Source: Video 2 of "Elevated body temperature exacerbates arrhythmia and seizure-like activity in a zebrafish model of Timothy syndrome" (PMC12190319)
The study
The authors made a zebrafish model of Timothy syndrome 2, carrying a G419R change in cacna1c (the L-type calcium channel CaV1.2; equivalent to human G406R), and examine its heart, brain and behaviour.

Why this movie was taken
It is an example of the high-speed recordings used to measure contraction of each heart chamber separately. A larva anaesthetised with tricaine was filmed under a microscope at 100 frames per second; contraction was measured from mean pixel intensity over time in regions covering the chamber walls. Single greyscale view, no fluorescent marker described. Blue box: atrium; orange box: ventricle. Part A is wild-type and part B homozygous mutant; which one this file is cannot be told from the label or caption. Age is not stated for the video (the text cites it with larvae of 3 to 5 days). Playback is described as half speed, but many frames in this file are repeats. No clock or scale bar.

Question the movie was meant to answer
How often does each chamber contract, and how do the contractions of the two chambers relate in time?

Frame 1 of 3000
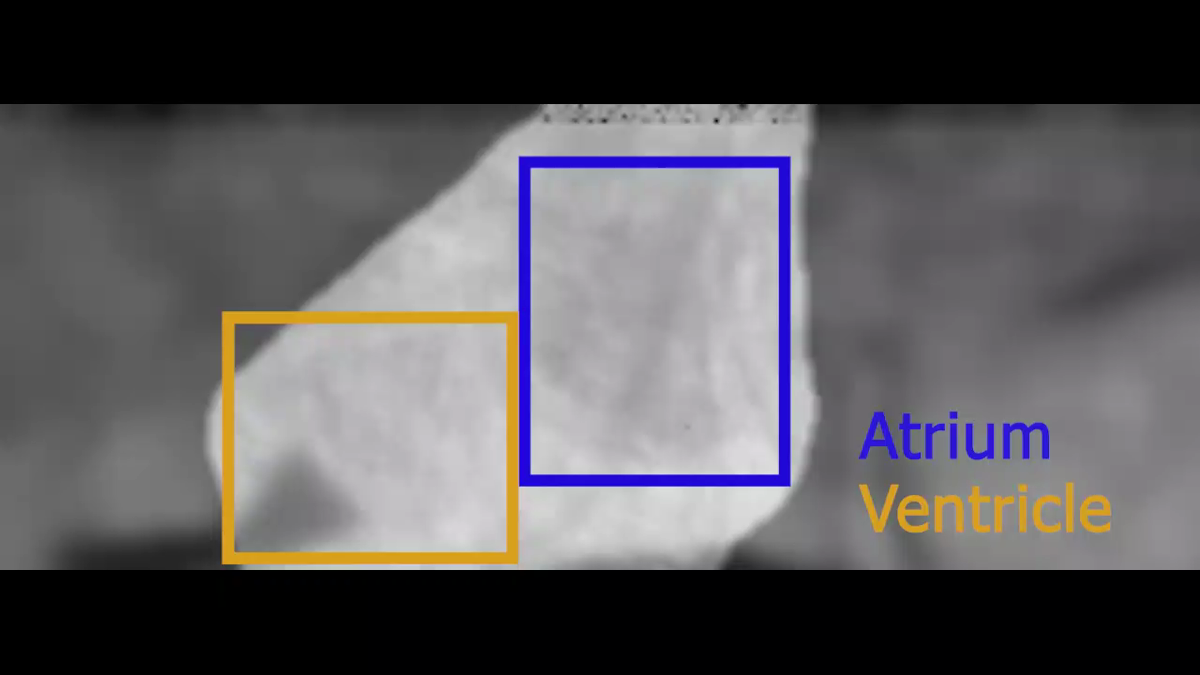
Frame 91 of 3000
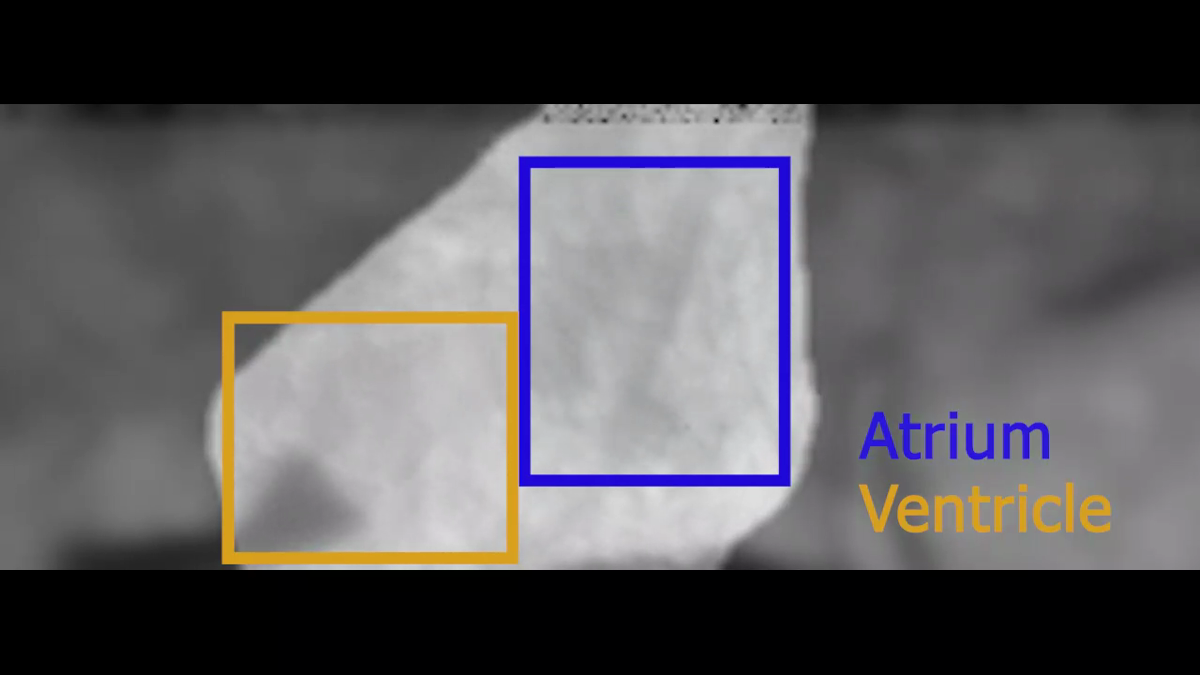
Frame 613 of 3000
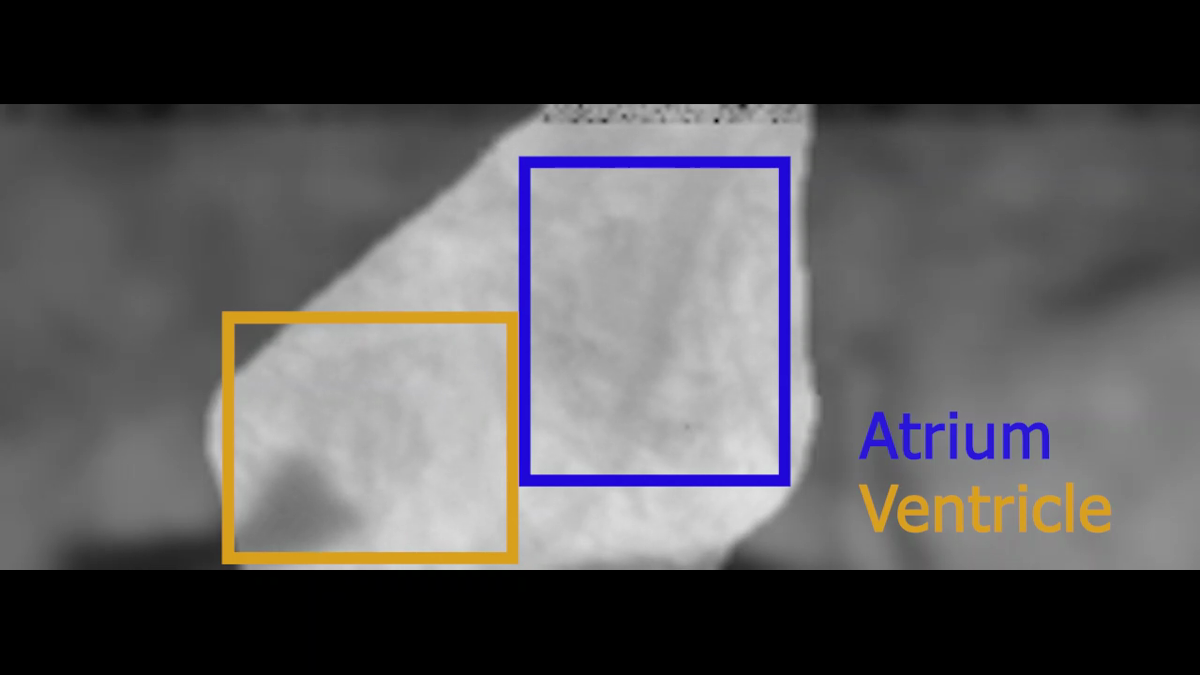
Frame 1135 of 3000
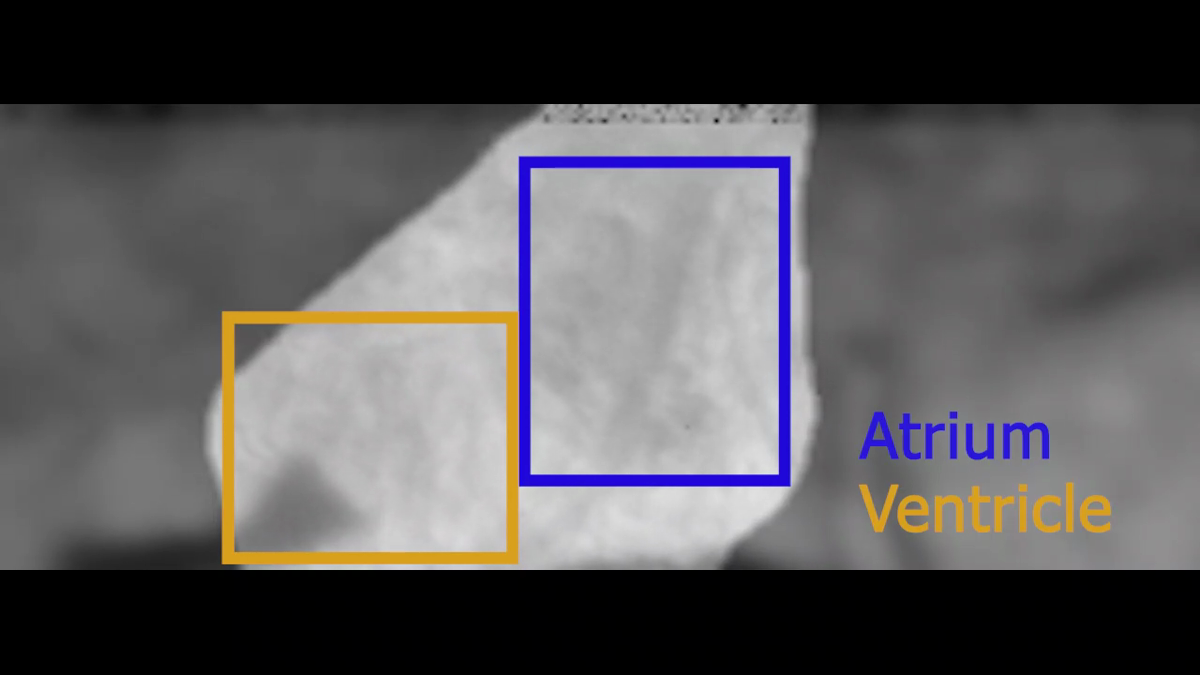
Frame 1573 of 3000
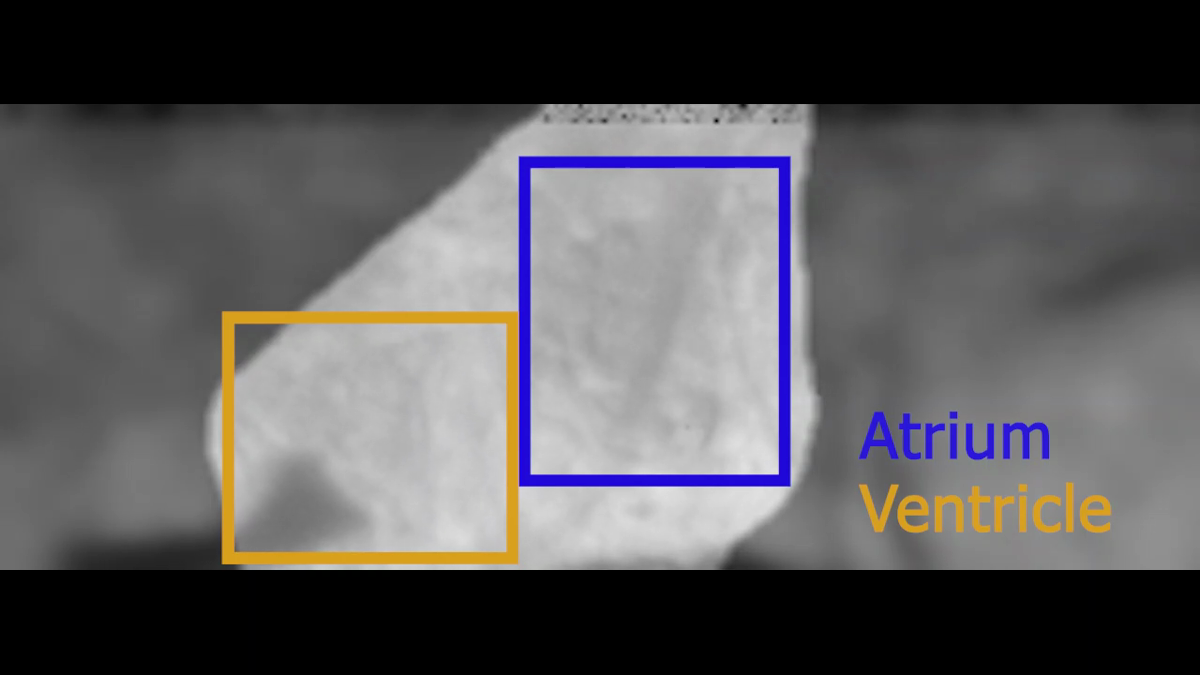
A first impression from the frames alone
Two atrial events per ventricular beat, with no change of ratio through the recording. Seen: the atrium pales twice for each ventricular darkening in all 34 complete cycles. The ventricle responds only to the main atrial emptying. No cycle shows a 1:1 beat, gradual lengthening or dropped main beat. Inference: fixed 2:1 conduction with every second atrial beat blocked. Such stability suggests the heart is well inside the blocked range rather than at its edge. Established: prolonged ventricular repolarisation can cause 2:1 block in zebrafish and in Timothy syndrome patients. Brightness does not record excitation. Tricaine could also slow conduction, although the companion larva beats 1:1.

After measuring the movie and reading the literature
Larval heart: two atrial beats per ventricular beat
In this one fish larva the upper heart chamber pales twice for every beat of the lower chamber, as the paper already reports, and the two palings are unevenly spaced (about 35 then 53 file frames), a detail not found in the passages of the paper that we read.

What cannot be tested comes first: the movie records brightness, not excitation, in one larva whose genotype is inferred from rhythm and caption. The cause of the missing ventricular beat is therefore untested.

The 2:1 pattern is real. The atrium pales 68 times, 34 main and 34 second events in strict alternation. The second is about half the first (10.5 vs 20.2 grey levels) and more than twenty times background SD. The ventricle darkens strongly at 34 of 34 main events and at none of 34 second events. 'Only', however, is too strong: a small dip, about 6% of the main one, exceeds quiet-diastole fluctuation in 15 of 34 second events (10 of 34 with a wider window). The cycle is steady at 87.9 +/- 1.2 frames. The companion heart beats 1:1, and none of its 84 cycles has a second atrial rise of this size.

The first reader missed that the atrial beats are uneven: about 35 frames from main to second and 53 from second to main, in 33 of 33 cycles and at every onset threshold tried. Ventricular darkening also coincides with atrial paling, so it probably marks filling rather than contraction; the count is unchanged.

I judge the second paling a true atrial contraction. It rises about as fast as the main one at the top and bottom of the atrium and starts top-first, as the main one does. Against this, the mid-atrium rises more slowly, the spatial patterns match only partly (r = 0.55), and the venous-inlet signal differs.

Functional 2:1 block from prolonged repolarisation remains the best explanation. It is known in Timothy patients, and one mutant in the paper switches to 2:1 while its atrial frequency holds. Uneven spacing could come from the ventricular beat hastening the next atrial beat, or from blocked premature atrial beats, which clinicians recognise by this pattern. The check for fixed coupling did not support the latter, though it is near the timing limit. Atrial voltage mapping would decide.

The claim that the heart sits well inside the blocked range is not supported: 34 cycles cannot show it, and 4 of 41 mutants switched rhythm. Genotype specificity is also imperfect in the paper: one wild-type larva in Supp. Fig. 4A has a slow ventricle.

The main finding is in the source paper's text, Fig. 4 and this very video. What is left as new is the uneven atrial timing in one larva, compatible with the faint 1 and 3 Hz lines of the paper's 2:1 mutant.

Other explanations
1. Blocked atrial bigeminy (premature A2 in a refractory ventricle), about 25%. FOR: A2 early and smaller in all cycles; pattern only partly like A1 (r = 0.55); unequal atrial intervals are the clinical sign. AGAINST: same top-first order; smaller size follows from less filling time. Fixed coupling, the test that could favour it, was NOT shown: both intervals change about equally with cycle length (slopes 0.48-0.54 and 0.46-0.52 at 20-50% onset; 0.27 and 0.73 at 70%), and the spread is near the sampling limit.
2. Passive emptying at ventricular relaxation, or crosstalk, about 5%. FOR: A2 starts as ventricular paling ends; small dip in 15 of 34. AGAINST: dip only about 6% of the main one; 0 of 84 control cycles show such an atrial rise, though in a differently oriented heart.
3. Retrograde (echo) atrial beat, about 4%. FOR: fixed timing. AGAINST: top-first order, a weak test because lags are 1-2 frames of mechanical onset.
4. True 1:1 with a very weak second ventricular beat, about 5%. FOR: the small dip. AGAINST: no ejection-like paling of comparable size after it.
5. Splice, flicker or display artefact, <1%: background SD 0.45, real jitter, no identical successive kept frames.
6. Tricaine as sole cause: unlikely, since 25 of 25 wild-type and heterozygous larvae in Fig. 4E were 1:1 under it; contribution not excluded. Counter-evidence to genotype specificity: Supp. Fig. 4A shows one wild-type larva with ventricle about 43 bpm, below its atrium.

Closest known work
Nearest: PMC12190319 (source, opened): reports this 2:1 rhythm and cites this video. Left as new: only the uneven atrial intervals, 33 of 33 cycles in one larva.
PMC13724642 (journal version, opened by keyword): same 2:1 claim, adds that tricaine slows the heart; a search for interval, ectopic, unequal and irregular found no atrial interval analysis.
PMC11322077 (opened): neonate with blocked atrial bigeminy mimicking AV block; same short-long atrial pattern with fixed ventricular interval; human ECG, different cause.
PMC10969970 (opened): popdc1 zebrafish, 2:1 block in adult hearts, refractoriness or low excitability proposed; different gene, optical mapping.
PMC10407238 (opened): review, QT prolongation giving functional 2:1 block in Timothy patients.
PMC11390567 (opened): 2:1 block cannot be typed I or II; no ventriculophasic passage found.
Abstracts only: PMC12785441 (drug-induced AV block in zebrafish), PMC3403126 (fetal blocked bigeminy).

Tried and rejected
Splice, duplicate or flicker. Passive or crosstalk origin of A2, against the control. Retrograde origin by top/bottom latency: disfavoured, near resolution. Threshold dependence of the uneven spacing: none material. Fixed coupling of A2: not shown. Correlation of successive intervals (-0.39) discarded, because the shared A2 time makes it negative from timing error alone. Venous-inlet signal: differs between A1 and A2, unexplained. Searches for a zebrafish ventriculophasic or atrial-bigeminy report returned none.

